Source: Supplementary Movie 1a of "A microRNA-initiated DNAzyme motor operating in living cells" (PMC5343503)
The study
The authors attach locked DNAzyme strands and many substrate strands to 20 nm gold nanoparticles. A target microRNA (miR-10b) is meant to remove the lock, and Mn2+ is the DNAzyme cofactor. They test the system in solution and in cultured human breast cells.

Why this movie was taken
To follow individual nanoparticles in a cell-free solution; no cells are filmed. This version of the motor carries Cy5-labelled strands paired with quencher-labelled hairpin substrates. It is designed so that cutting a substrate releases its quencher while the Cy5 stays on the particle. White dots on black are Cy5 fluorescence on nanoparticles. The mix contained target miRNA (300 pM), nanoparticles (30 pM) and 0.5 mM MnCl2, and was held between slide and coverglass. Imaging: DeltaVision OMX, 60X/1.49 TIRF objective, 647 nm laser; 120 frames in 30 min (about 15 s apart), 100 ms exposure. Time 0 is MnCl2 addition, but the delay before the first frame is not stated. Single panel; no clock or scale bar is visible in the frames seen. A separate movie shows the no-target control.

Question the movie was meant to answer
Does the Cy5 signal of individual nanoparticles change over time with target and Mn2+ present, and if so, how?

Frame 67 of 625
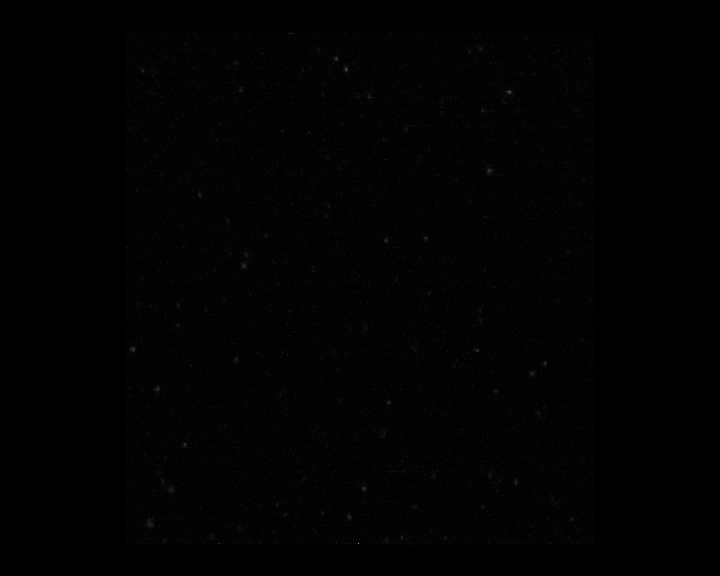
Each motor is a 20 nm gold nanoparticle carrying many substrate strands and some DNAzyme strands held inactive by a lock. By design, miR-10b pairs with the lock and strips it away. The freed DNAzyme can then bind a neighbouring substrate and, with Mn2+ as cofactor, cut it. In DNAzyme walkers generally, the cut pieces bind too weakly to hold the enzyme, so it moves to the next intact substrate, and one unlocking event yields many cuts. Here each cut should release a quencher-bearing fragment while Cy5 stays on the gold, so a particle's brightness should report its accumulated cleavage. With about ten targets per particle, the experiment asks whether individual particles brighten, and whether they do so gradually or abruptly.

At this early point most Cy5 still appears quenched: only a few dozen faint, scattered spots rise above a nearly black background, and a handful are modestly brighter. Those may be motors that have already begun cutting, since Mn2+ was added an unstated time earlier, but incomplete quenching or small particle clusters could look the same. Fully quenched particles would be invisible, and TIRF shows only those near the glass, so the spot count is not the particle count. One frame cannot show cleavage; this is the baseline.

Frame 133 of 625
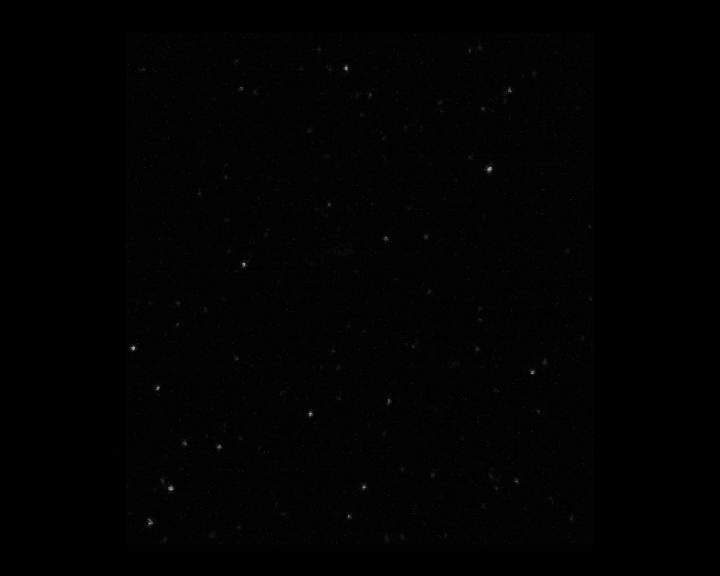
Individual motors now appear to be cutting their substrates: perhaps a dozen particles that stay in place on the glass have grown clearly brighter over roughly three minutes. Their Cy5 rises in small increments rather than one jump, as expected if DNAzymes cut substrate after substrate and each cut removes one quencher from a particle that keeps its dyes. Sharper focus may add to the gain, but other fixed particles stay dim or fade slightly, so a field-wide focus or illumination change cannot explain it all.

The uneven response probably reflects how many DNAzymes each particle carries and when miR-10b unlocked them; some dim particles may still be locked.

Newly visible particles need separate reading. One appeared faintly early in the interval and then brightened in place, whereas another appeared late, already bright, and probably landed from solution after cutting there. A few others vanished, probably by detaching. Spot number therefore mixes arrival with activation; the fixed particles are the better evidence.

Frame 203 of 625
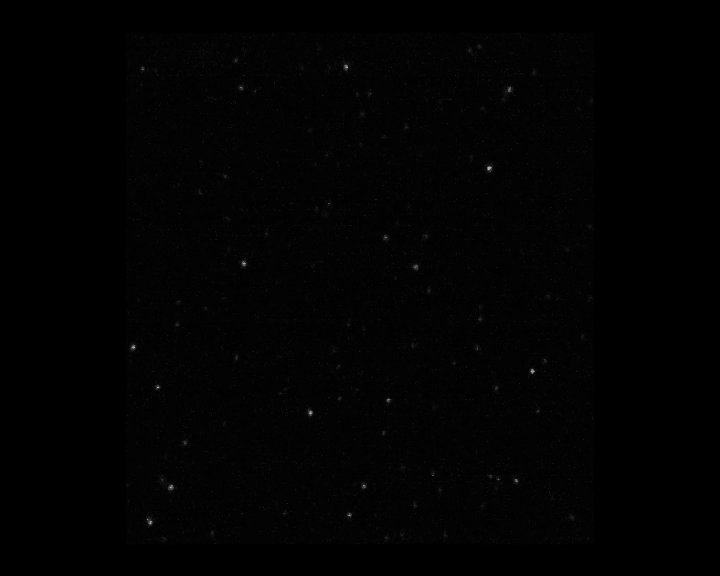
Motors are still cutting, though more slowly than before. Every one of the brightest fixed motors ends these three-odd minutes with more Cy5, typically by about 15% and by up to half, with much of the gain early in the interval. Most moderate motors also brighten, typically by about a quarter, and one roughly doubles. Those later risers may have been unlocked later or carry fewer active DNAzymes. The bright ones may be slowing because intact substrates near each tethered enzyme are running out, or because photobleaching offsets part of the new dequenching; brightness alone cannot separate these. Slightly sharper focus may add a little.

The abrupt changes look like traffic at the glass. One moderately bright motor disappears between consecutive views and does not return. Because it carries many dyes, detachment explains this better than bleaching. Another appears at the very end, already bright where nothing was visible before, so it probably did its cutting in solution and then landed. Neither event measures cleavage.

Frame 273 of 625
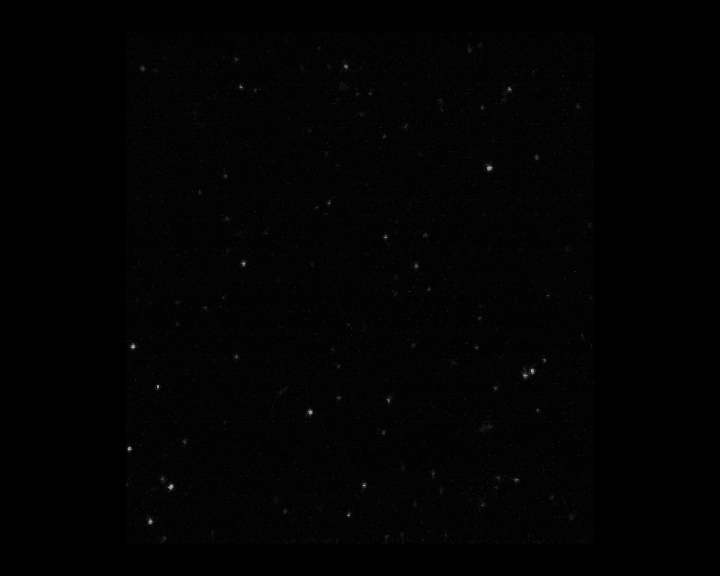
Cutting on the brightest long-resident motors is levelling off: they hold their Cy5 within flicker over these three-odd minutes. Most moderate and dim residents instead end slightly brighter, typically by about a tenth, and a few gain 40% or more. The motors therefore seem to slow down at different times. The bright ones may have used up the intact substrates within reach, with bleaching offsetting any remaining gain; a plateau alone does not prove that all substrates are cut.

The abrupt changes are exchange with solution. One motor appears very bright, stays, and soon settles at a lower level, so its dyes were probably unquenched before it landed. Another arrives bright, remains for about a minute and is gone by the next view, probably by detaching.

A dimmer arrival holds an almost constant Cy5 for nearly three minutes, with no visible cleavage after landing, and then vanishes. In that same view a somewhat brighter motor appears a few spot widths away, beside a bright resident that keeps its own signal. This may be one motor rebinding closer to the glass, or a replacement; it does not look like one cluster splitting.

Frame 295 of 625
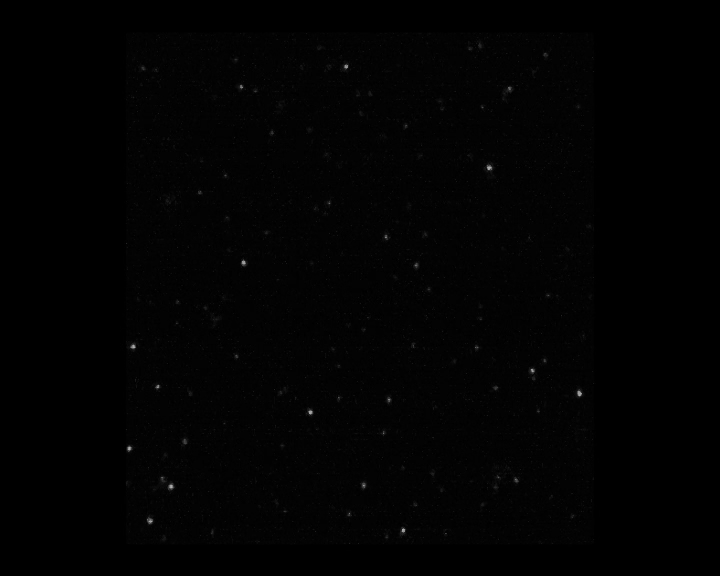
Over about a minute, the long-resident motors show no resolvable new cleavage: their Cy5 stays within its usual flicker, so the plateau continues. At roughly 15 s sampling this is a short window, and slow cutting could still be hidden by noise or bleaching.

Motors keep exchanging with the solution. The particle that had landed beside a bright resident stays for about half a minute, then is gone by the next view, while the resident keeps its signal. This supports the earlier reading of two separate particles. Loss of a many-dye signal in one step points to detachment rather than bleaching.

As it leaves, an equally bright motor appears elsewhere near the glass and then holds steady; another lands bright at the very end. Both were probably dequenched in solution. The first could even be the departed particle re-landing, since a free 20 nm particle can diffuse tens of micrometres between exposures, but identity is lost once a motor leaves the TIRF layer.

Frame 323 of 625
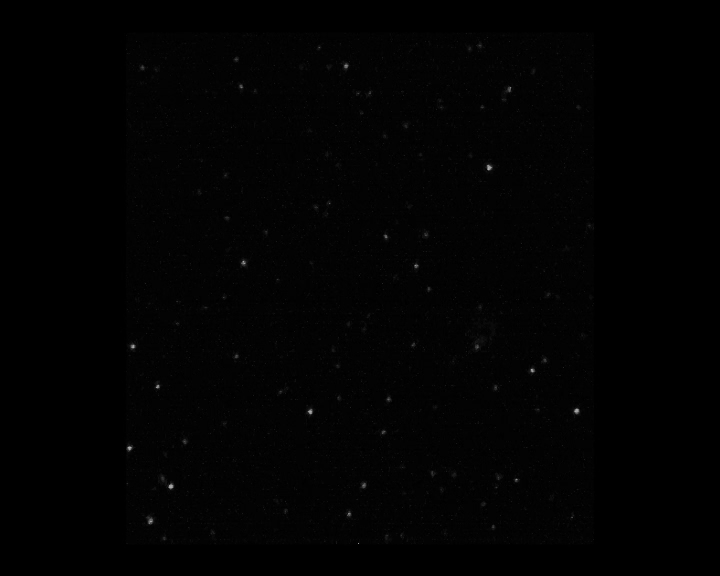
Some motors appear to be held to the glass only loosely. One of the brightest shifts slightly early on, stays there for about a minute, then reappears about three spot widths away at nearly the same brightness. Its neighbours stay put, so this is not stage drift. The particle probably lost its contact and rebound nearby, although one motor leaving and a similar one landing cannot be excluded. This movement of the whole particle is distinct from DNAzymes stepping between substrates on its surface, which lies far below the optical resolution.

Another bright motor keeps its signal for most of the interval, then vanishes between consecutive views, probably by detaching. Faint diffuse clouds, each seen in one view only, probably record unbound motors diffusing during the 100 ms exposure.

Most long-resident motors show no sustained Cy5 gain, so the plateau continues; a few dimmer ones end slightly brighter, too little to establish new cleavage.

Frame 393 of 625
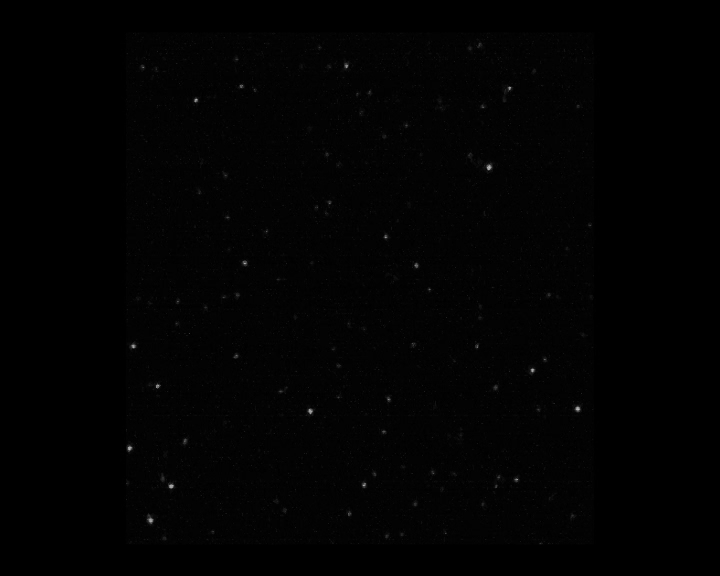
The brightest resident motors stay on their cleavage plateau, but the dim ones do not. Over these three-odd minutes the bright motors keep their Cy5 within flicker and the moderate ones show no common trend. Most dim residents gain, typically by about a fifth. Some motors therefore probably still cut substrates slowly, perhaps because they unlocked late or carry few active DNAzymes; a small approach to the glass could add signal too.

Loose attachment to the glass gains support from a moderate motor that holds one position for most of the interval, shifts about two to three spot widths, then is gone. Its neighbours stay put, so it probably lost its hold and briefly rebound before escaping.

A brighter motor lands late and holds one place for about 45 s. It then disappears as one of nearly the same brightness appears several spot widths away for a single view. After one view with neither, an equally bright motor appears at a third place nearby. One weakly held particle landing repeatedly is the simplest reading, but separate motors cannot be excluded.

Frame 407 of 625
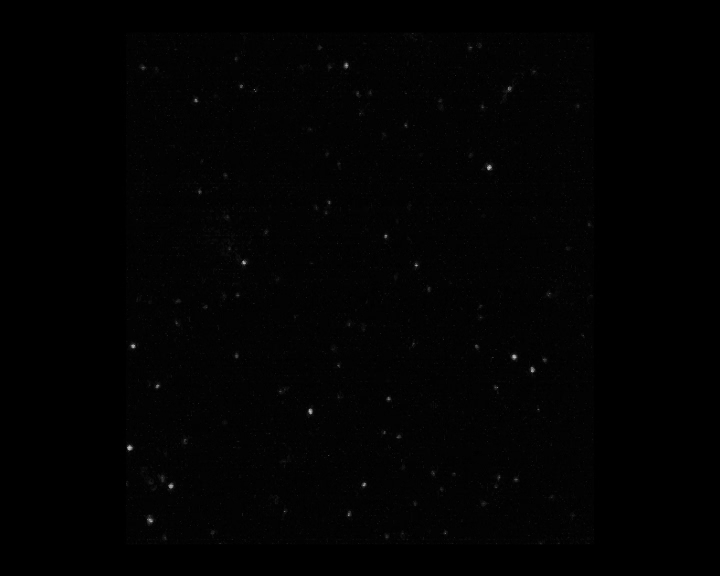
Motors keep exchanging between glass and solution, while cleavage shows no resolvable progress over these roughly 40 s: the other bright residents keep their Cy5 within flicker, so the plateau holds.

One of the brightest motors stays steady and then vanishes between consecutive views. In that same view an equally bright motor appears about a dozen spot widths away, beside a resident that neither moves nor dims. Losing so many dyes in one step points to detachment rather than bleaching, and arriving at full brightness means the newcomer was dequenched beforehand. It could be the same particle re-landing, since 15 s is ample for a free motor to diffuse that far, but a chance exchange of two motors would look identical.

A dim pair shows the same pattern in that step: one disappears as another appears several spot widths away. Faint diffuse patches in the last two views are probably unbound motors or out-of-focus material, not cleavage.

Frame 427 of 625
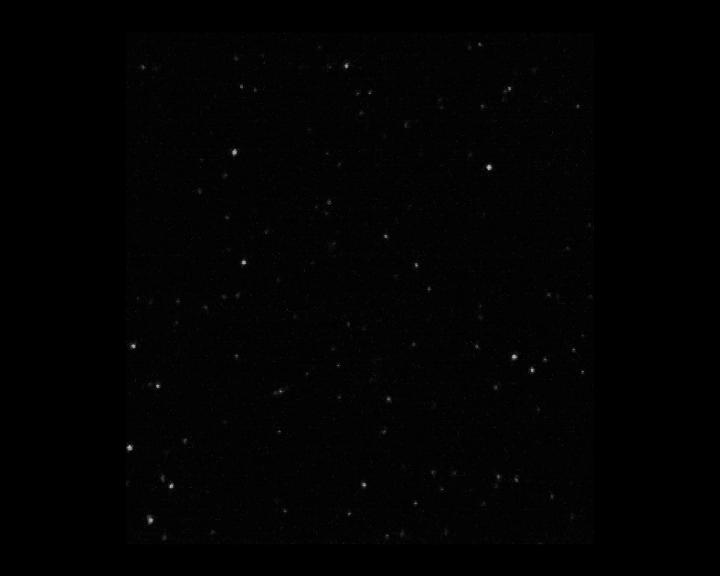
The bright residents that stay put show no resolvable new cleavage over this minute, but at least one dim resident probably is still cutting. It gains about half its Cy5 without moving, in several steps, so neither a landing nor a shared focus change explains it well; settling closer to the glass could contribute.

Other activity is motors binding to and leaving the glass. One moderately bright motor holds its place and then vanishes. In the same view a clearly brighter motor appears a few spot widths away. If this were one particle, the jump would probably reflect a position deeper in the TIRF field rather than a burst of cutting. Two separate motors are at least as likely.

The newcomer stays for only about 15–30 s. It is then gone, just as a similarly bright motor appears several spot widths further on. A long-held bright motor elsewhere disappears in that same step, so the new arrival could be either of those two or a third from solution. All were probably dequenched before landing.

A few dim motors also land and others leave. The earlier diffuse patch next to a bright resident has gone while the resident is unchanged, which fits passing or out-of-focus material.

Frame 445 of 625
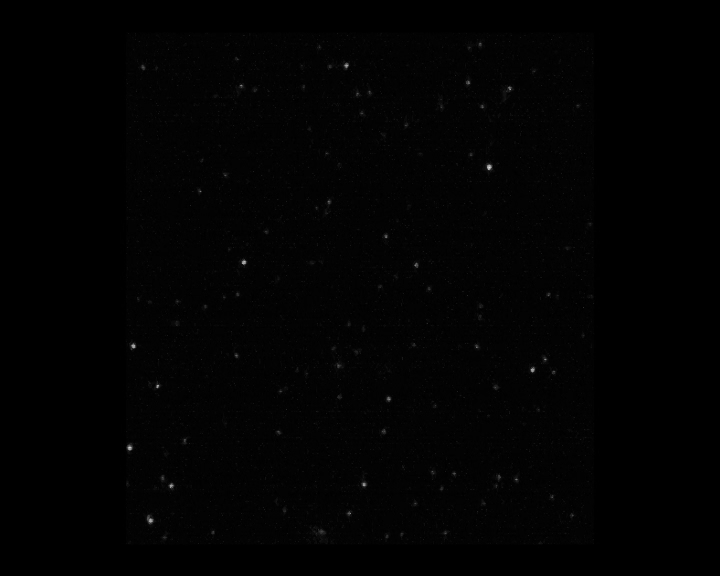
Two of the brightest motors leave the glass during these roughly 50 s, while the remaining bright residents keep their Cy5 within flicker, so the cleavage plateau holds. The first stays steady, then vanishes between consecutive views as its close neighbours stay lit. The second holds its level until the last view and is then gone. Loss of a many-dye signal in one step again points to detachment. Unlike some earlier departures, the first has no equally bright arrival in the same view, so it probably escaped into solution or left the TIRF layer.

As the second leaves, a clearly dimmer motor appears far away. It is probably a different particle, already partly dequenched, although landing farther from the glass could also lower its signal. A dim motor also disappears as another appears several spot widths away, a possible rebinding.

Diffuse patches shift between views, fitting unbound or out-of-focus material. These departures lower the field's total Cy5 without reversing any cleavage.

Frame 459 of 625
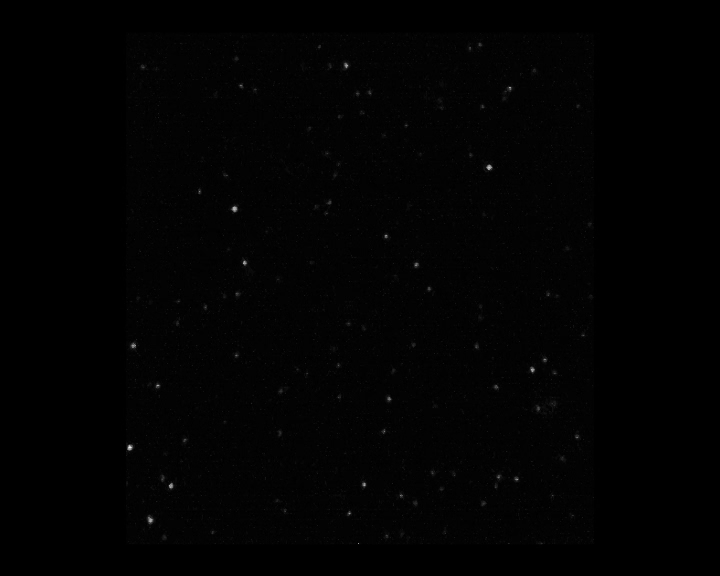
One loosely held motor now moves over the glass, while cleavage shows no resolvable progress: the long-resident motors keep their Cy5 within flicker. A very bright motor appears within one sampling step, so it was dequenched before landing, and could be one of the two that recently left. Over the next roughly 30 s it shifts about two spot widths, then about four back the other way, at nearly constant brightness while its neighbours stay put.

A free 20 nm particle would travel much farther in 15 s, so this motor is probably held weakly, releasing and rebinding nearby or sliding along the surface. This is the clearest support yet for loose attachment, although separate motors replacing each other cannot be fully excluded. The changing direction argues against steady flow.

Elsewhere, a moderately bright motor leaves early, another is seen in one view only, and a third lands late and remains. None of this exchange measures cleavage.

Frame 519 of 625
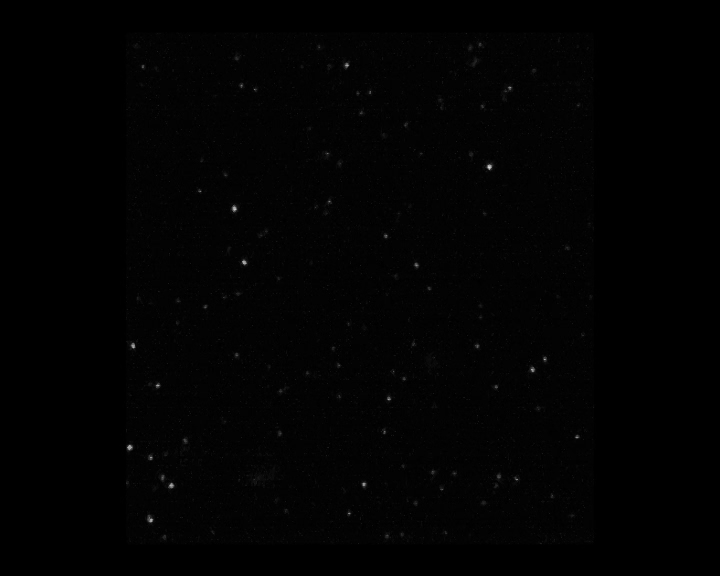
The brightest motors show no resolvable new cleavage over these roughly three minutes. All of those present at the start stay in place with Cy5 within flicker, so the motor that had just been wandering has apparently found a firmer hold on the glass. Moderate residents show no common trend: about as many end up as down, and one gains by around 40% in place, so slow cutting may continue there. A few dim ones lose nearly half their signal. Bleaching of some dyes, or a small shift deeper into solution, explains that better than detachment; cutting should only add signal.

Exchange continues among less bright motors. Two leave early, and a moderately bright one that had been held for minutes goes in one step partway through. A few others are caught in one view only, too briefly to have bound firmly. One dim motor lands midway and remains for over a minute without a sustained gain; a brighter one appears only in the last view, probably already dequenched.

The diffuse patch near a dim resident is gone by the next view, while new ones appear elsewhere at the end, as expected for unbound motors or out-of-focus material.

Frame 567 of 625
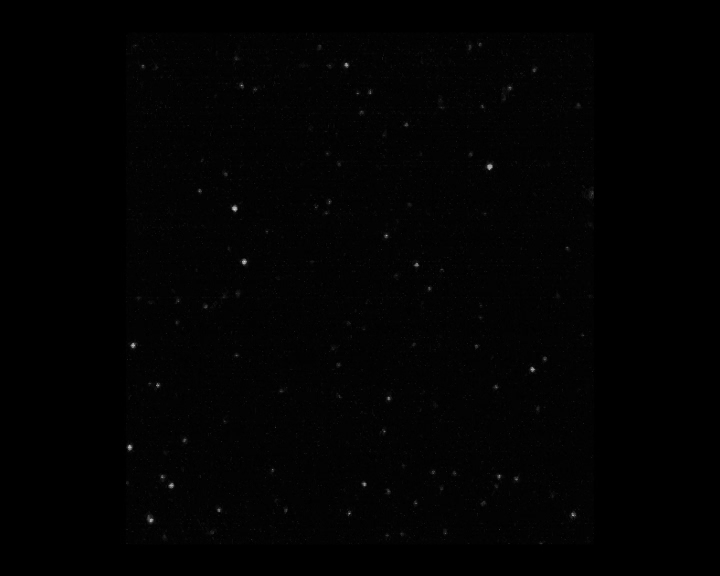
The brightest motors stay on their cleavage plateau over these two-odd minutes, keeping their Cy5 within flicker and staying where they were. No moderate resident dims beyond flicker, and several dim ones end brighter by around 40% in place, so slow cutting may be continuing on late or weakly active motors. A small approach to the glass could look similar.

Less bright motors account for most of the abrupt change, by exchanging with solution. A moderately bright one disappears partway through. In the same view a brighter motor lands many spot widths away, on top of or next to a dim long-term resident, and stays to the end. This could be one motor re-landing closer to the glass or two different motors; the sudden gain at that spot is an arrival, not cutting. A dim motor also vanishes; two others appear briefly nearby, and another lands several spot widths away and remains. Short-range rebinding is possible, but unproven.

One dim resident looks brighter and doubled for about a minute, then returns to its former level. A second motor probably landed beside it and left, since genuine cleavage would leave a lasting gain.

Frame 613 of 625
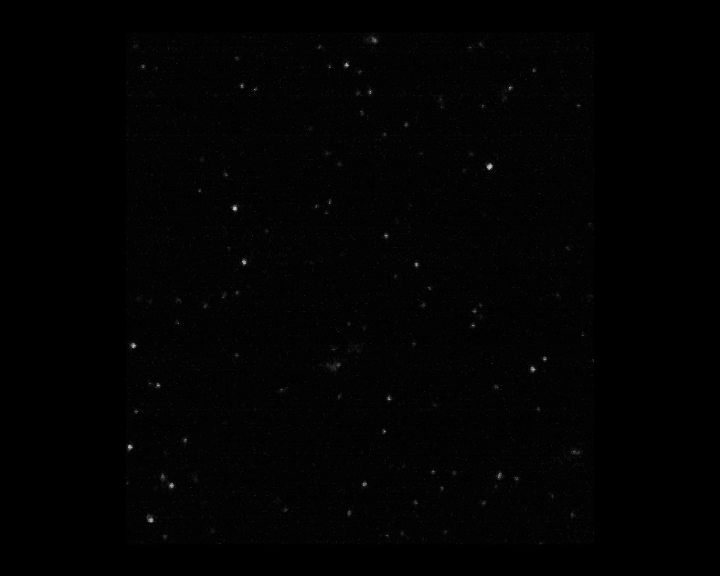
The brightest motors' cleavage plateau persists over these two-odd minutes: they stay in place with Cy5 within flicker. Among dimmer residents the picture is mixed. A few, including some moderate ones, gain a quarter or more in place, as late cutting would, and about as many fade.

One new arrival again shows loose attachment to the glass. It lands moderately bright, shifts about two spot widths by the next view, then holds for about a minute at a steady level, as if its first contact was weak and the next firmer. Another motor lands near a resident and stays without a sustained gain, so neither visibly cuts after landing. At the end, a long-held motor vanishes as another appears a few spot widths away, either a rebinding or a replacement.

The bright motor that had recently landed on a dim resident leaves partway through. The signal there falls abruptly to the level the dim resident had before, so two particles shared the spot and the bright one detached. Bleaching would not give so sharp a drop back to that level. Two other motors are seen in one view only. The diffuse patches probably record unbound or out-of-focus material.

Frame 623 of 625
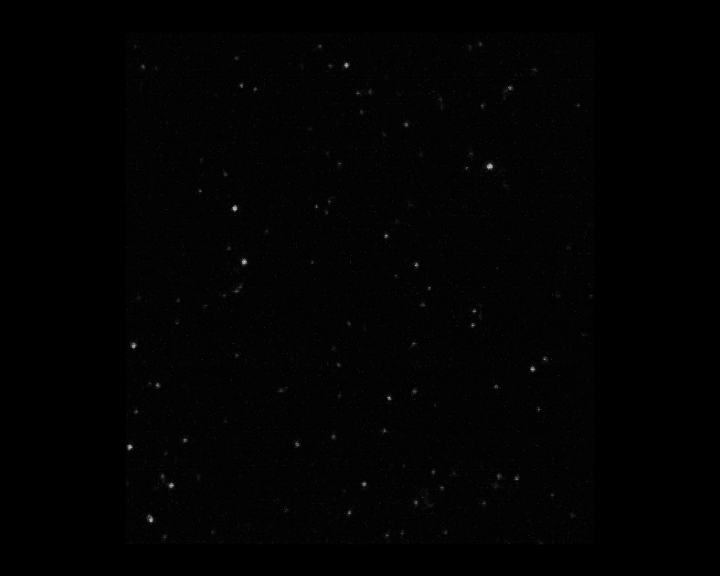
The motors end the recording with no resolvable new cleavage: over these last 30 s or so, the brightest residents stay in place with Cy5 within flicker, and no moderate resident changes enough to read as cutting or loss. So short a window could not show slow cutting. The only clear activity is binding at the glass. Two motors appear together near a resident, already unquenched. By the next view the dimmer one is still there, while the brighter one has gone and a similarly bright motor sits more than ten spot widths away, on the far side of its companion. Probably one loosely held motor released and rebound, though replacement is possible. Another dim motor lands only in the last view.

The diffuse patches vanish but leave a dim motor at the edge of one unmoved, so they were probably passing or out-of-focus material.

Overall, the brightest fixed motors rose early and then levelled off, while many dimmer ones kept gaining slowly, consistent with repeated cleavage at very different rates. The separate no-target movie shows almost no spots, so the signal fits miR-10b unlocking, although no single particle there can be followed through a rise.

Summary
Each motor is a gold nanoparticle carrying many quenched, Cy5-labelled substrates and a few locked DNAzymes. By design, miR-10b removes a lock, and the freed DNAzyme uses Mn2+ to cut one neighbouring substrate after another. Each cut releases a quencher while Cy5 stays on the particle, so brightness reports accumulated cleavage. Times are approximate and count from the start of the recording; MnCl2 was added earlier.

At about 3 min most visible motors were faint. By about 6.5 min, perhaps a dozen fixed motors had brightened in small increments, the brightest roughly 2.4-fold, consistent with repeated cleavage. They were still gaining at about 10 min, more slowly, and nearly levelled off by about 13 min; afterwards they gained only another 10% or so, and one lost signal. Many dimmer motors behaved differently: most kept brightening slowly to the end, some two- to threefold, and a few began late. Throughout, motors landed on and left the glass, often arriving already bright. At about 22 min one apparently moved locally before settling.

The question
The movie answers it largely. Individual fixed nanoparticles do brighten with target and Mn2+, gradually and at very different rates: a bright subset rises within minutes and then nearly holds, many dim ones creep upward for the whole recording, and a few fade. Frames 67 to 133 show the fast rise, 133 to 273 the slowing. Frames 67 and 295 give the clearest contrast at the same positions. Frames 295 and 623 show the near-plateau of the bright motors and the continued gain of dim ones.

Sharper focus adds to the early rise, but total signal per particle rises too, and unequal responses argue against focus or illumination alone. Single cuts are not resolved, and DNAzyme walking is inferred. The no-target movie shows only a handful of faint spots throughout, which supports dependence on miR-10b; its displayed field is smaller. Dependence on Mn2+ needs a no-Mn2+ control.

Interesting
1. Motors differ widely in rate and onset. They may differ in time of unlocking, active DNAzyme number or dye load; height above the glass also matters. The variation is clear, its cause is not. Varying miR-10b dose, then releasing and counting all Cy5 per particle, would help separate these.

2. The brightest motors nearly plateau by about 13 min while dim neighbours still gain, so the plateau is not a shared stop such as loss of Mn2+. Substrates beyond each tethered DNAzyme's reach may remain uncut, or bleaching may balance slow cutting. I am fairly confident of the contrast, less so of exhaustion. Imaging with fewer exposures would test bleaching; adding excess free DNAzyme afterwards would reveal remaining intact substrates.

3. Some bright motors appear to hop short distances or detach. Losing substrate fragments could weaken or alter their contact with glass, but this is a guess: quenched motors are invisible, so any dependence on cleavage could be a detection bias, and replacement by another motor is possible. Faster tracking by gold scattering, comparing cleavable with non-cleavable substrates on passivated and bare glass, would test it.

